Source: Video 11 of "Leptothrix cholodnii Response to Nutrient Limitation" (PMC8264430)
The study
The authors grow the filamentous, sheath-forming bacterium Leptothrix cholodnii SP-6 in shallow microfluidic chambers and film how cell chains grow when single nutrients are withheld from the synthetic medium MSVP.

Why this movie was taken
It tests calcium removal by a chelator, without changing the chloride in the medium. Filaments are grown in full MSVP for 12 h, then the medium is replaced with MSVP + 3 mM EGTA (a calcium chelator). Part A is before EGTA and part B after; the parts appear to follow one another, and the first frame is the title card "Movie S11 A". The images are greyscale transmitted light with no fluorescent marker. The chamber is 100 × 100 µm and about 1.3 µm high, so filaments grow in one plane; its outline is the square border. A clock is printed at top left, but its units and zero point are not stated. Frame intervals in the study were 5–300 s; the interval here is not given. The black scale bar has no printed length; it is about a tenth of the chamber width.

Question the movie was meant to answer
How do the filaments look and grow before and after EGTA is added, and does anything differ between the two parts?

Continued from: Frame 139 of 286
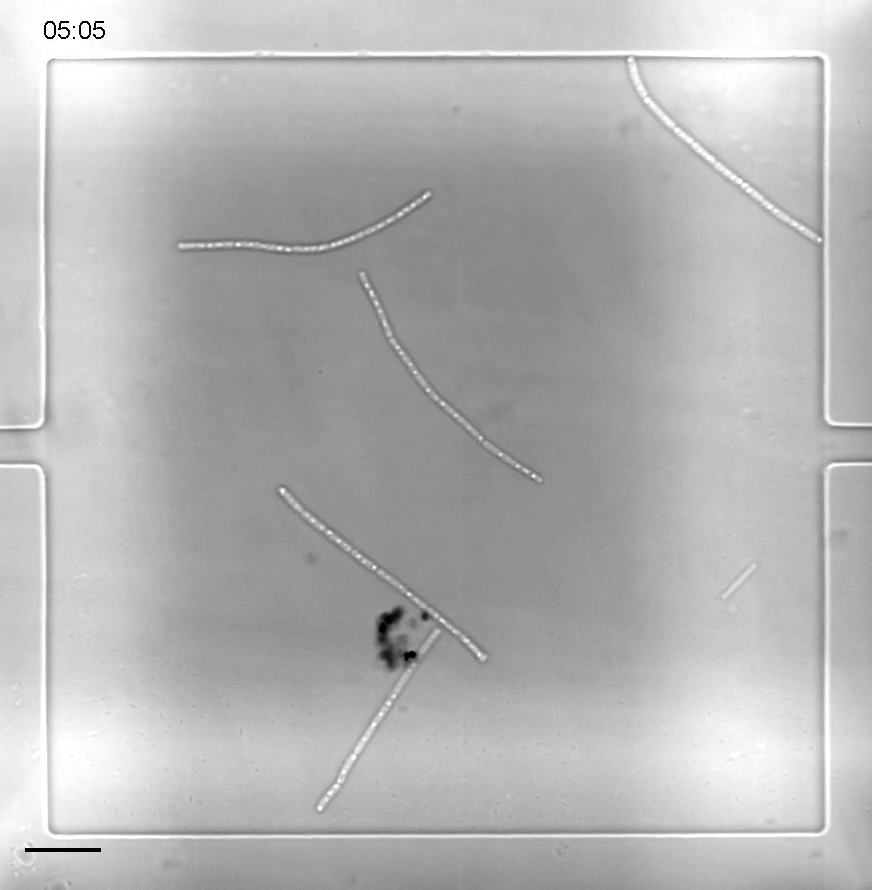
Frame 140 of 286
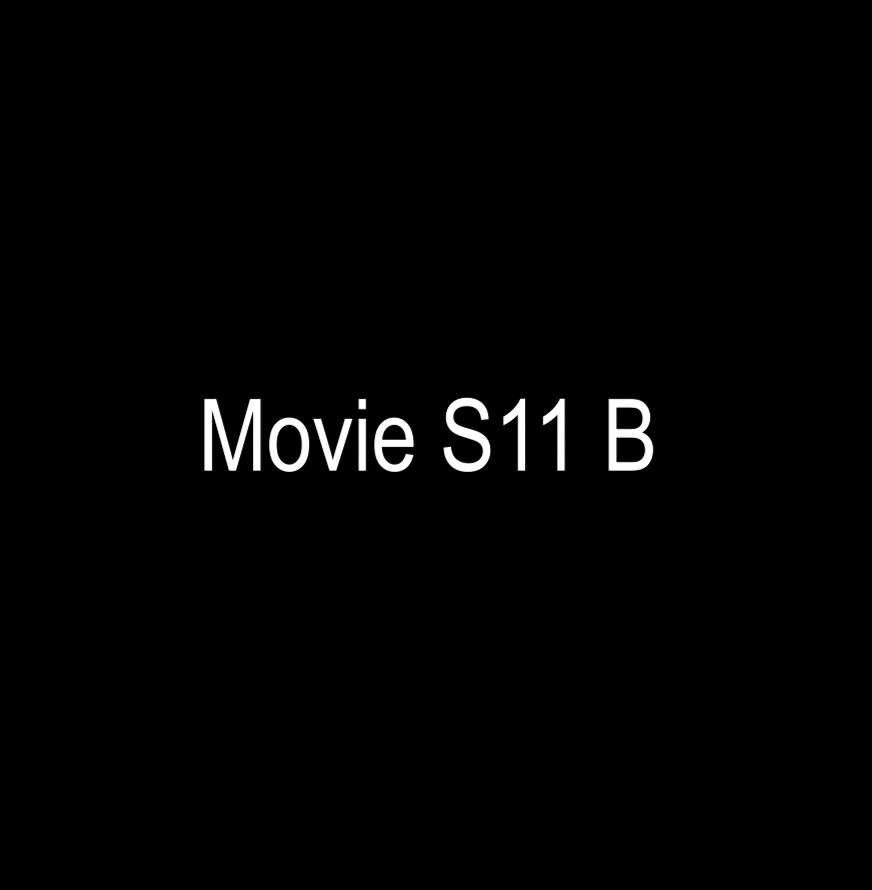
No cells are visible, because this is the title card for part B, the stage after EGTA, so the filaments' response to calcium removal cannot be judged yet. Part A's clock ends at 05:05, while the stated culture in full MSVP lasted 12 h. Unfilmed growth may therefore separate the two parts, and part B may not open on these chains at these lengths.

Part A leaves five unbroken chains of constant width, still elongating but more slowly than at the start. I earlier called the fast early growth the EGTA baseline; because growth slowed before any chelator was present, slower growth in part B would not by itself implicate calcium.

More telling would be a sharp change in rate, cells separating, altered width or lysis. If calcium mainly holds the envelope or sheath together, separation or lysis might come early; if it mainly supports growth, intact chains might simply stop lengthening. These are expectations, not observations.

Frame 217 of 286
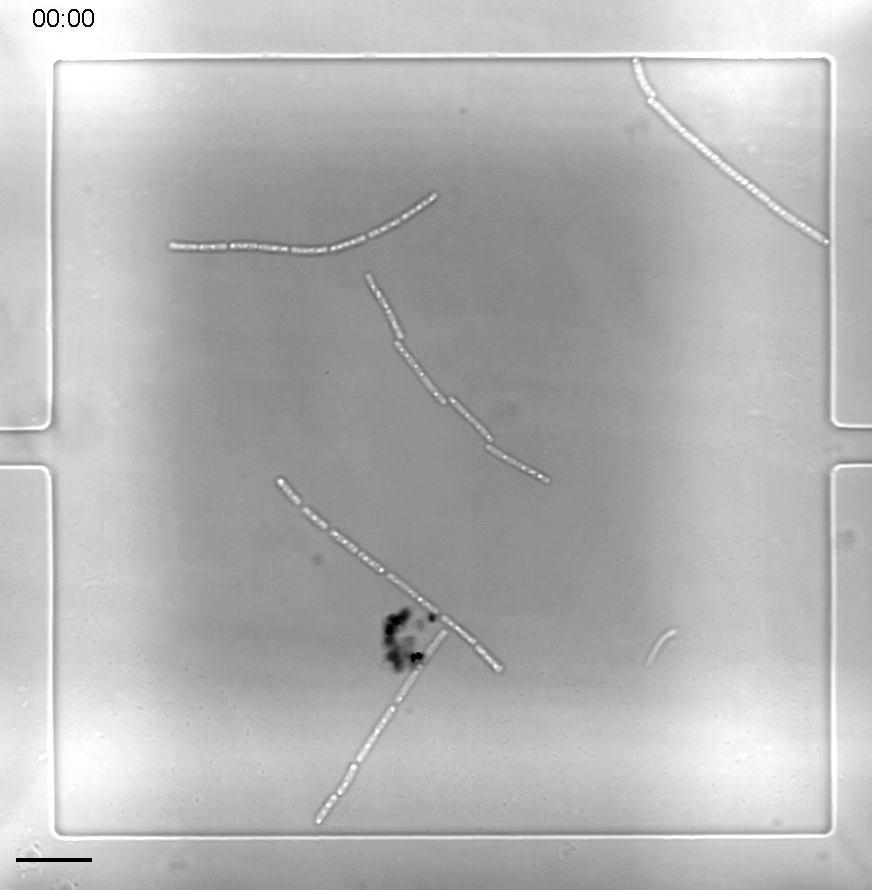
Part B opens on the same *L. cholodnii* population, presumably at or just after the switch to EGTA, as the clock has reset to 00:00. The topmost chain is about 35 µm long, close to its 34 µm late in part A, so my suggestion of extensive unfilmed growth between the parts looks wrong. This gives a direct starting point for the chelator, although the length of the gap is unknown.

The growing cells have not lysed or swollen, and they still carry refractile granules, but their junctions have changed in that gap. Dark gaps now divide the topmost and two lower chains into segments, probably cells or short runs of cells that remain in line. The central chain consists of four segments, roughly 7–10 µm each, whose ends are laterally offset, and the wall-touching chain has a sideways step at the bend near its free end. Junctions are therefore loose or partly detached, but I cannot tell whether this came from growth pressure, the medium exchange or calcium loss.

The pale chain has been carried about 13 µm and is now bent, while the growing chains have stayed near their places. Flow during the medium exchange probably moved it, which fits weak attachment and means the same flow may have strained the other chains. One time point shows no growth response yet.

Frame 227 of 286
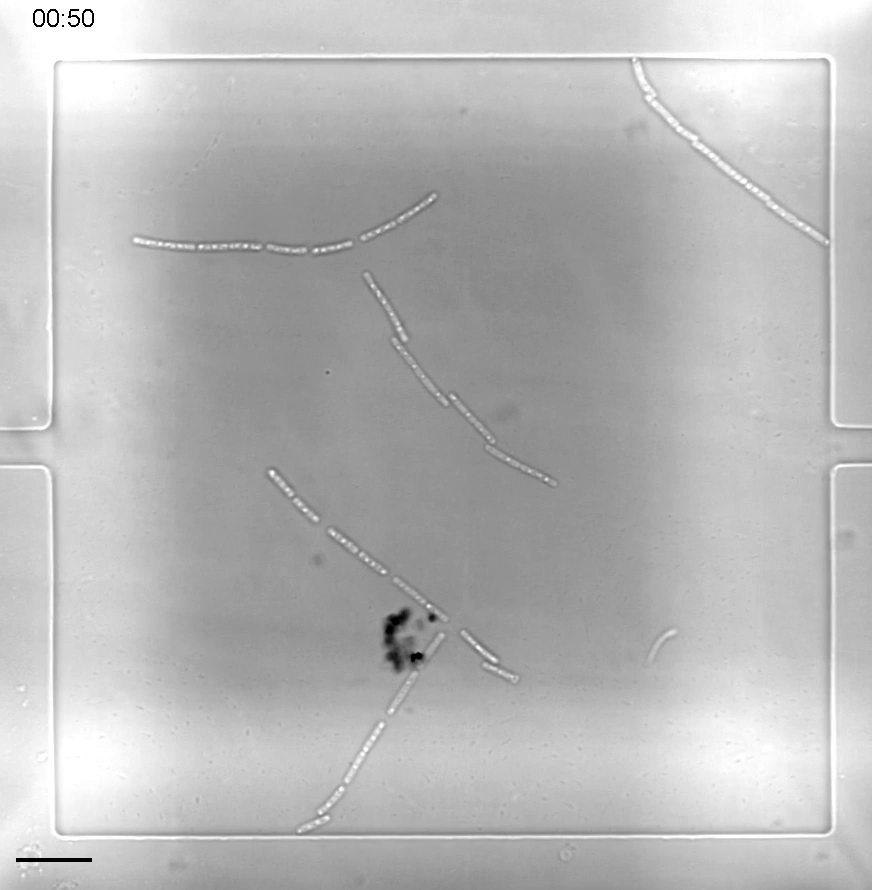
With EGTA present, the *L. cholodnii* chains are coming apart at their junctions while the cells keep growing, a separation not seen in 5 h of part A. In the upper of the two lower chains, gaps widen within minutes, the inner end segment swings out of line by 00:15 and lies alongside its neighbour by 00:25. The wall-touching chain, which already had one step near its free end, gains a second by about 00:40, and the lowest chain's end segment has folded beside the next near the wall. In the topmost chain several gaps widen steadily, the largest to about 1 µm.

The central chain's four segments each lengthen about 8–13% in 50 min, within or slightly below the late part A rate. Cells have therefore not stopped elongating or lysed, which points to lost cohesion. Calcium probably helps sheath polymers or cell-pole adhesion hold junctions together; which one, these images cannot show. Continued elongation against walls or held neighbours then pushes loosened cells sideways, although compression alone does not readily explain the widening gaps. The topmost chain still extends mainly at one end, so some attachment apparently remains. The pale chain is unchanged.

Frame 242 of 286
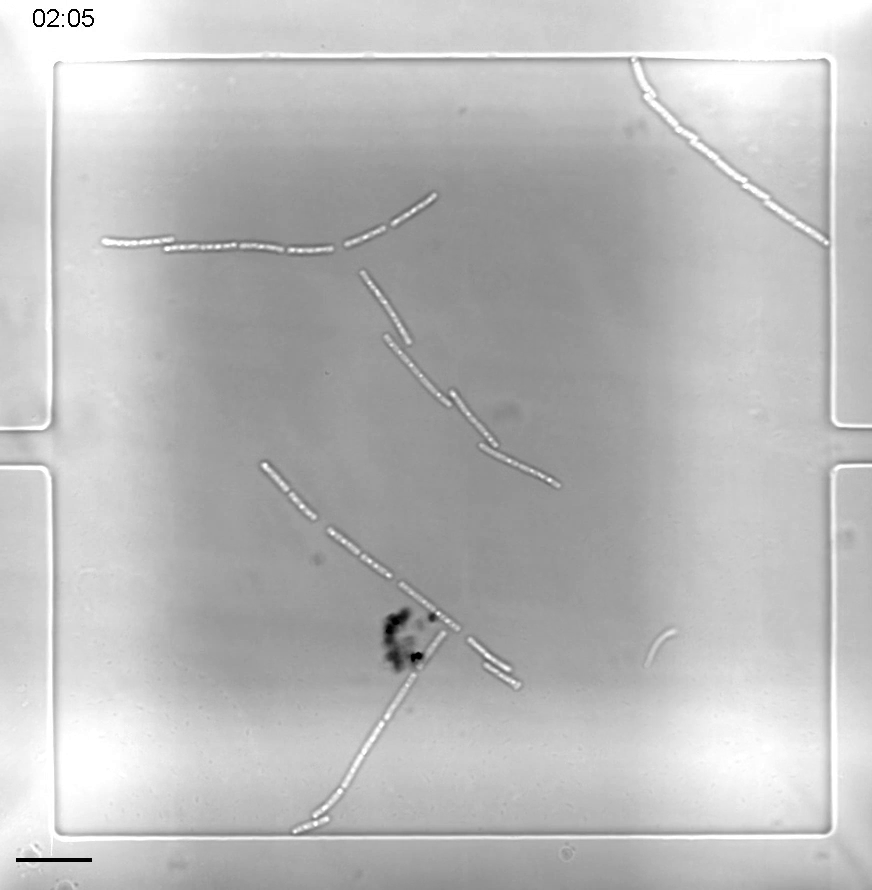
The *L. cholodnii* cells keep growing under EGTA, but their growth now slides segments past one another instead of lengthening the chains. The central chain's four segments each gain about 11–16% in 75 min, while its end-to-end span grows only about 3%; the overlap at its offset junctions absorbs the rest. Growth is therefore no faster, and probably slightly slower, than late in part A.

The topmost chain now loses cohesion too. Its advancing end segment slips beside the next between about 01:00 and 01:30. The main part behind it then stops advancing, and its continued elongation begins to fill the gaps between segments instead. A narrow gap near its opposite end has widened, while others toward the advancing end close. The wall-touching chain gains more sideways steps between its two held ends. In the lowest chain, elongation closes an earlier gap between segments, so gaps do not simply keep widening.

Detached segments stay close and aligned, probably held by surface adhesion, confinement or residual sheath. None visibly lyses, which still favours weakened cell-cell cohesion over acute envelope failure. The pale chain is unchanged.

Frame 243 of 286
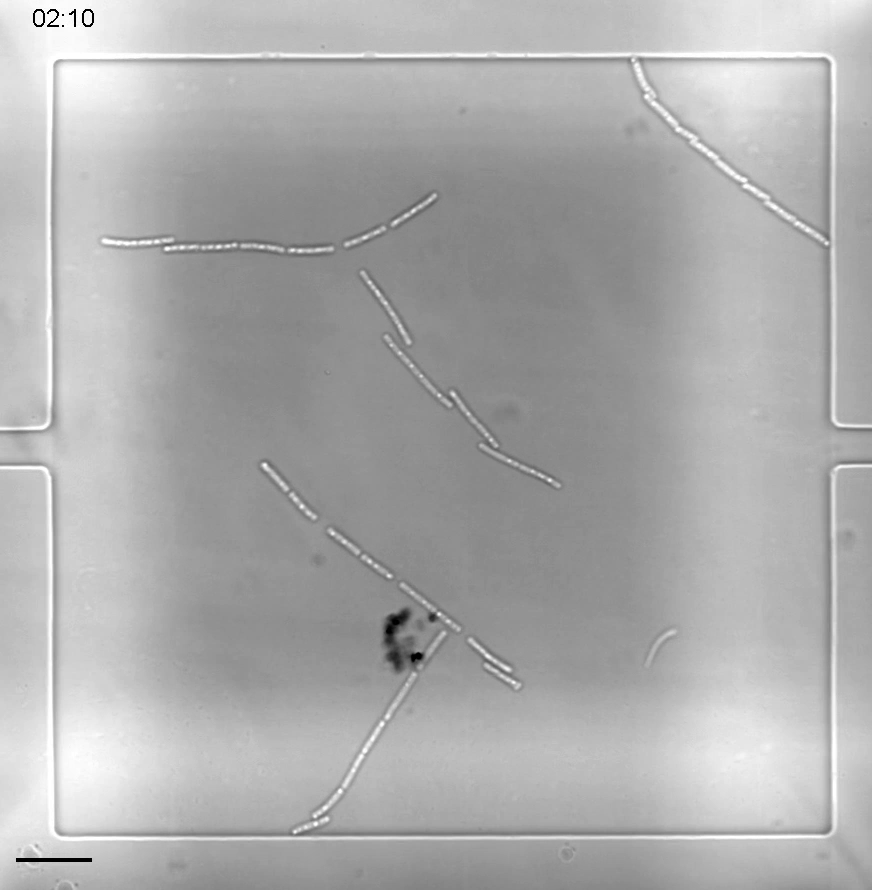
The *L. cholodnii* segments do not visibly change over these 5 min under EGTA: no new junction opens, no gap closes and no cell lyses. At the recent pace of about 11–16% in 75 min, each central segment should gain only about 0.1 µm, which is at the measurement limit, so this interval shows neither continued growth nor arrest.

The stillness does say something about attachment. The central chain's segments keep their positions and overlaps, and the separated end pieces of the two lower chains stay beside their neighbours. Free rods of this size would probably drift or rotate noticeably in 5 min, so losing end-to-end cohesion has not set them loose. Something still holds them, whether surface adhesion, residual sheath or the tight chamber ceiling. Separation therefore seems gradual, probably paced by elongation acting on weakened junctions, rather than a sudden dispersal. The pale chain is unchanged.

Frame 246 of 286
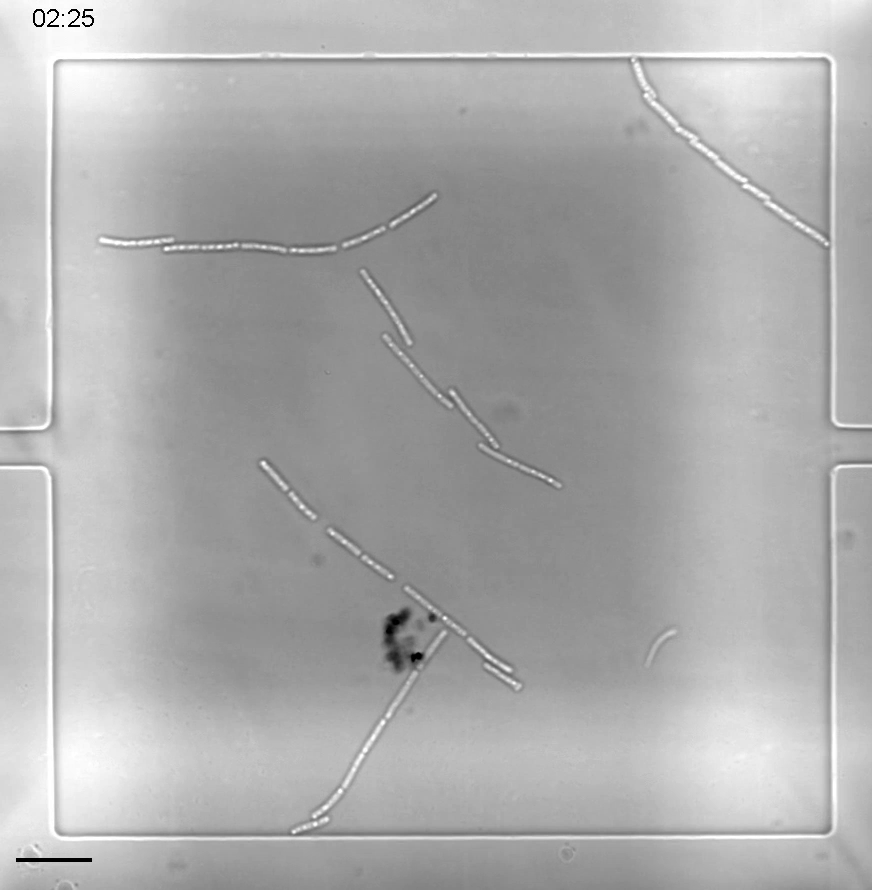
One detached *L. cholodnii* segment has slid along its chain's axis under EGTA. In the upper of the two lower chains, the segment beside the lowest chain's tip moves roughly 0.7–0.9 µm toward the outer end, mostly between 02:15 and 02:20. The gap ahead nearly closes and the one behind widens. At the recent pace a segment about 9 µm long should add only about 0.2–0.3 µm in 15 min, so this is mainly displacement, not elongation. It shows that nothing rigid joins this segment to its neighbours and corrects my last note: the hold on it is weak. Movement straight along the axis hints at guidance by residual sheath, though released growth pressure or slight flow could also drive it.

In the topmost chain, the largest gap narrows from both sides, consistent with slow elongation refilling it, so a closing gap need not mean restored adhesion. The other chains hardly change, and no cell lyses.

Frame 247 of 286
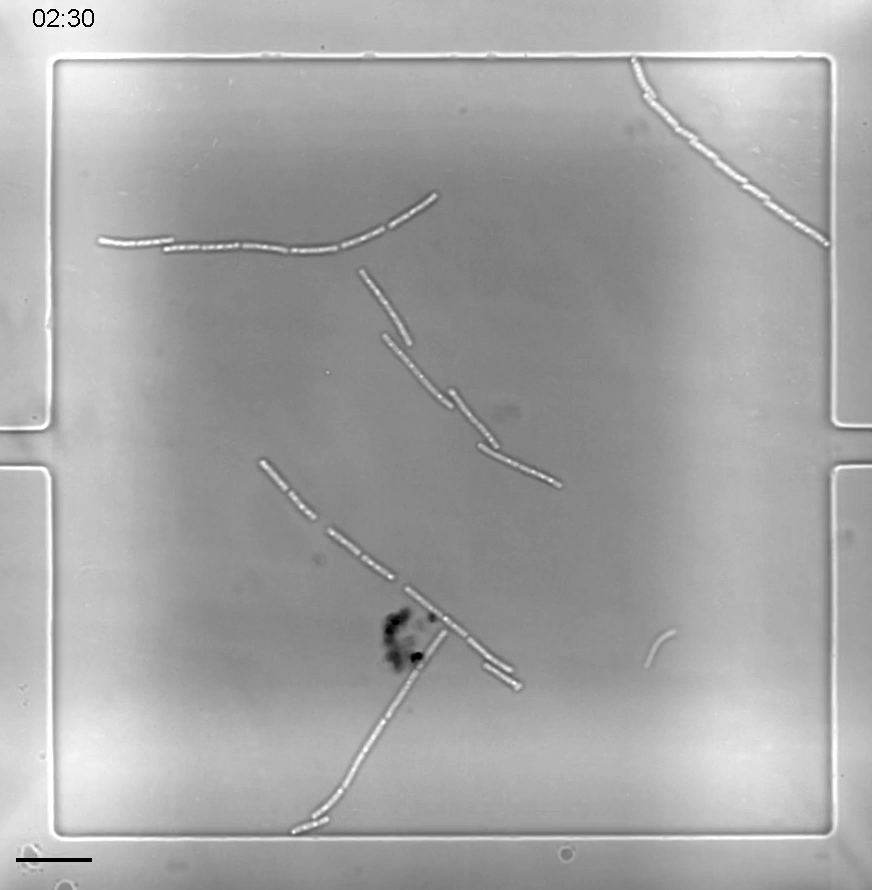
The *L. cholodnii* segments essentially hold their positions under EGTA for these 5 min, with no new separation, no lysis and no measurable elongation of single segments, as expected when each should add only about 0.1 µm.

The segment that slid along the upper of the two lower chains has now almost stopped. The gap it left behind stays open, while the one ahead is nearly closed, and the segments farther back do not move. Because it has come up against the segment ahead, its arrest is what contact would produce and does not by itself rule out slow flow as the driver. That no other segment moved with it still favours a local cause, such as a release of growth pressure against a weak surface or sheath hold.

In the topmost chain, the narrowed gap closes further, to about half its previous width. Segments on both sides of it elongate into the space, so small gains summed along the chain show growth that no single segment reveals in 5 min. The pale chain is unchanged.

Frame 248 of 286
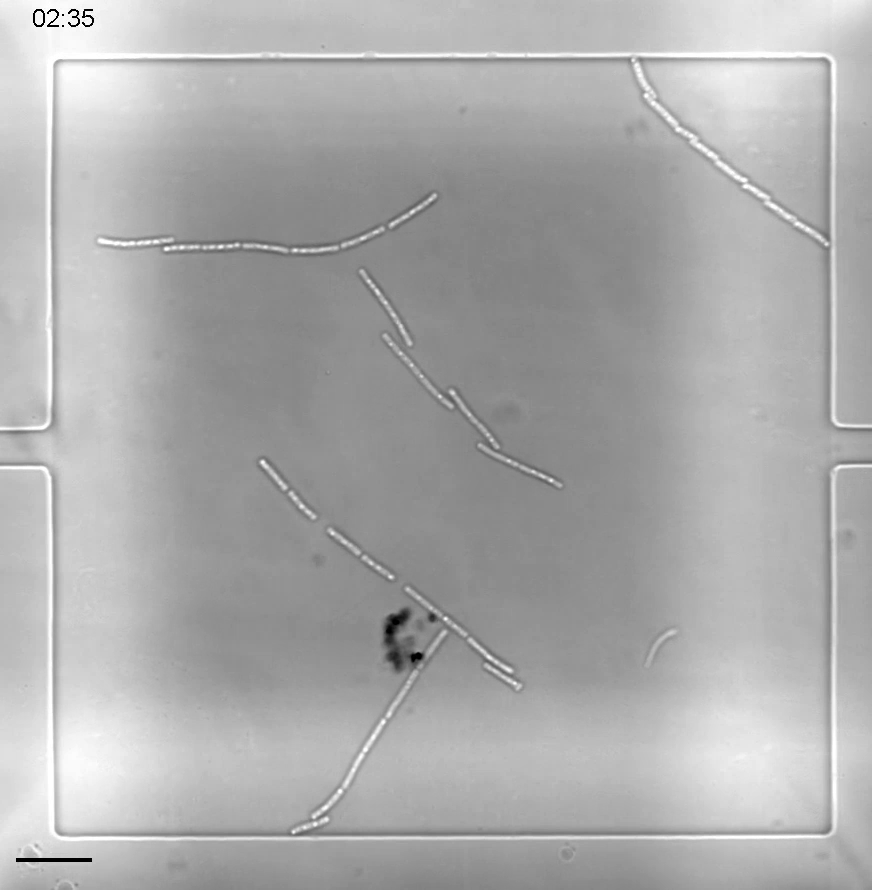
The *L. cholodnii* chains change little over these 5 min under EGTA. No junction opens, no cell lyses, and elongation of single segments is below what one interval can resolve.

The segment that slipped along the upper of the two lower chains stays in its new place for a second interval. The gap behind it remains open and the one ahead almost closed. This suggests that the cells do not readily re-form an end-to-end connection across an open gap while calcium is chelated. Probably only slow elongation could refill that gap.

The topmost chain shows such refilling: its large gap, more than 1 µm wide 25 min ago, has now almost disappeared, while the chain's main part has not advanced. Growth there has so far gone into taking up slack rather than into extending the chain, so the cells have not arrested. Contact at this junction need not mean restored adhesion. The detached end segments of several chains still lie beside their neighbours, consistent with weak retention by the surface, chamber ceiling or residual sheath. The pale chain remains intact.

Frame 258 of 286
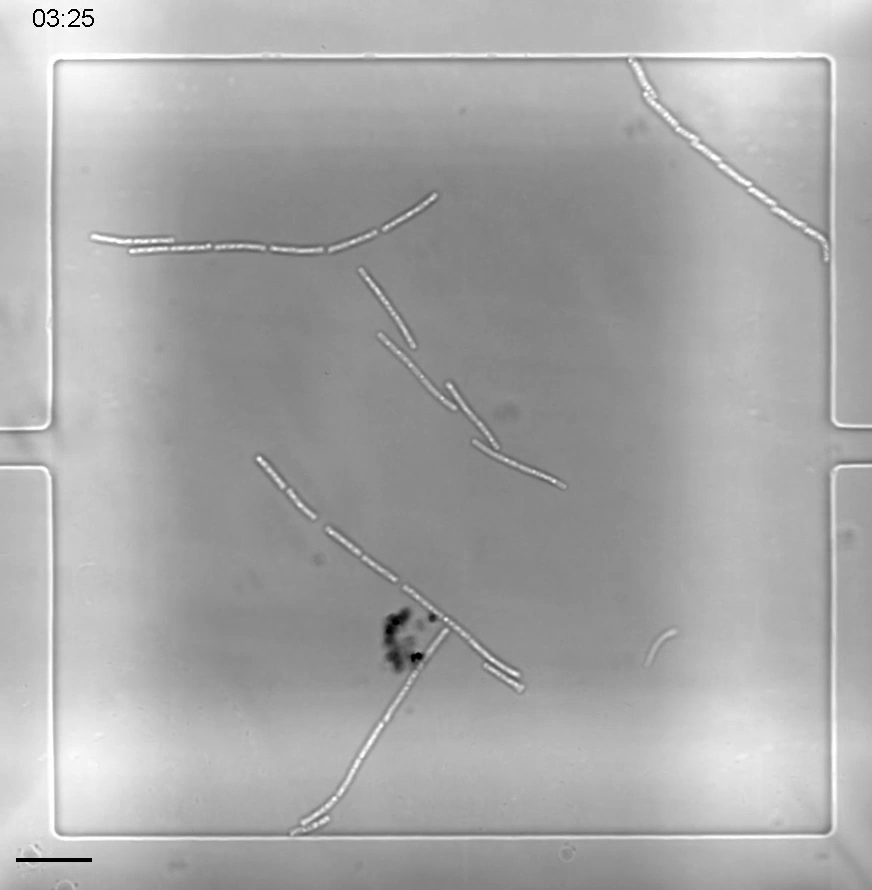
The *L. cholodnii* cells are still growing after more than 3 h in EGTA, and that growth keeps shearing the chains apart at weakened junctions. In 50 min the central segments each lengthen about 6–11% (doubling in roughly 6–9 h), while their joint span grows only about 1–2%. Their pace is similar to earlier in part B, so the recent still intervals were not growth arrest.

The topmost chain shows this best. Once its largest gap has been taken up, by about 02:40–02:45, its segments push on one another again. With its far end nearly fixed, elongation along the chain adds up and drives its main part about 4.5 µm past the detached end segment, starting at about 02:50. That segment lengthens about 9% but is not dragged along, so it is held independently, probably by the surface or confinement, with little coupling to its neighbour.

The lowest chain likewise slides farther alongside its end piece. The wall-touching chain's tip bends along the side wall by 03:25, so its cells still push against it. No cell visibly lyses, again favouring lost cohesion over envelope failure.

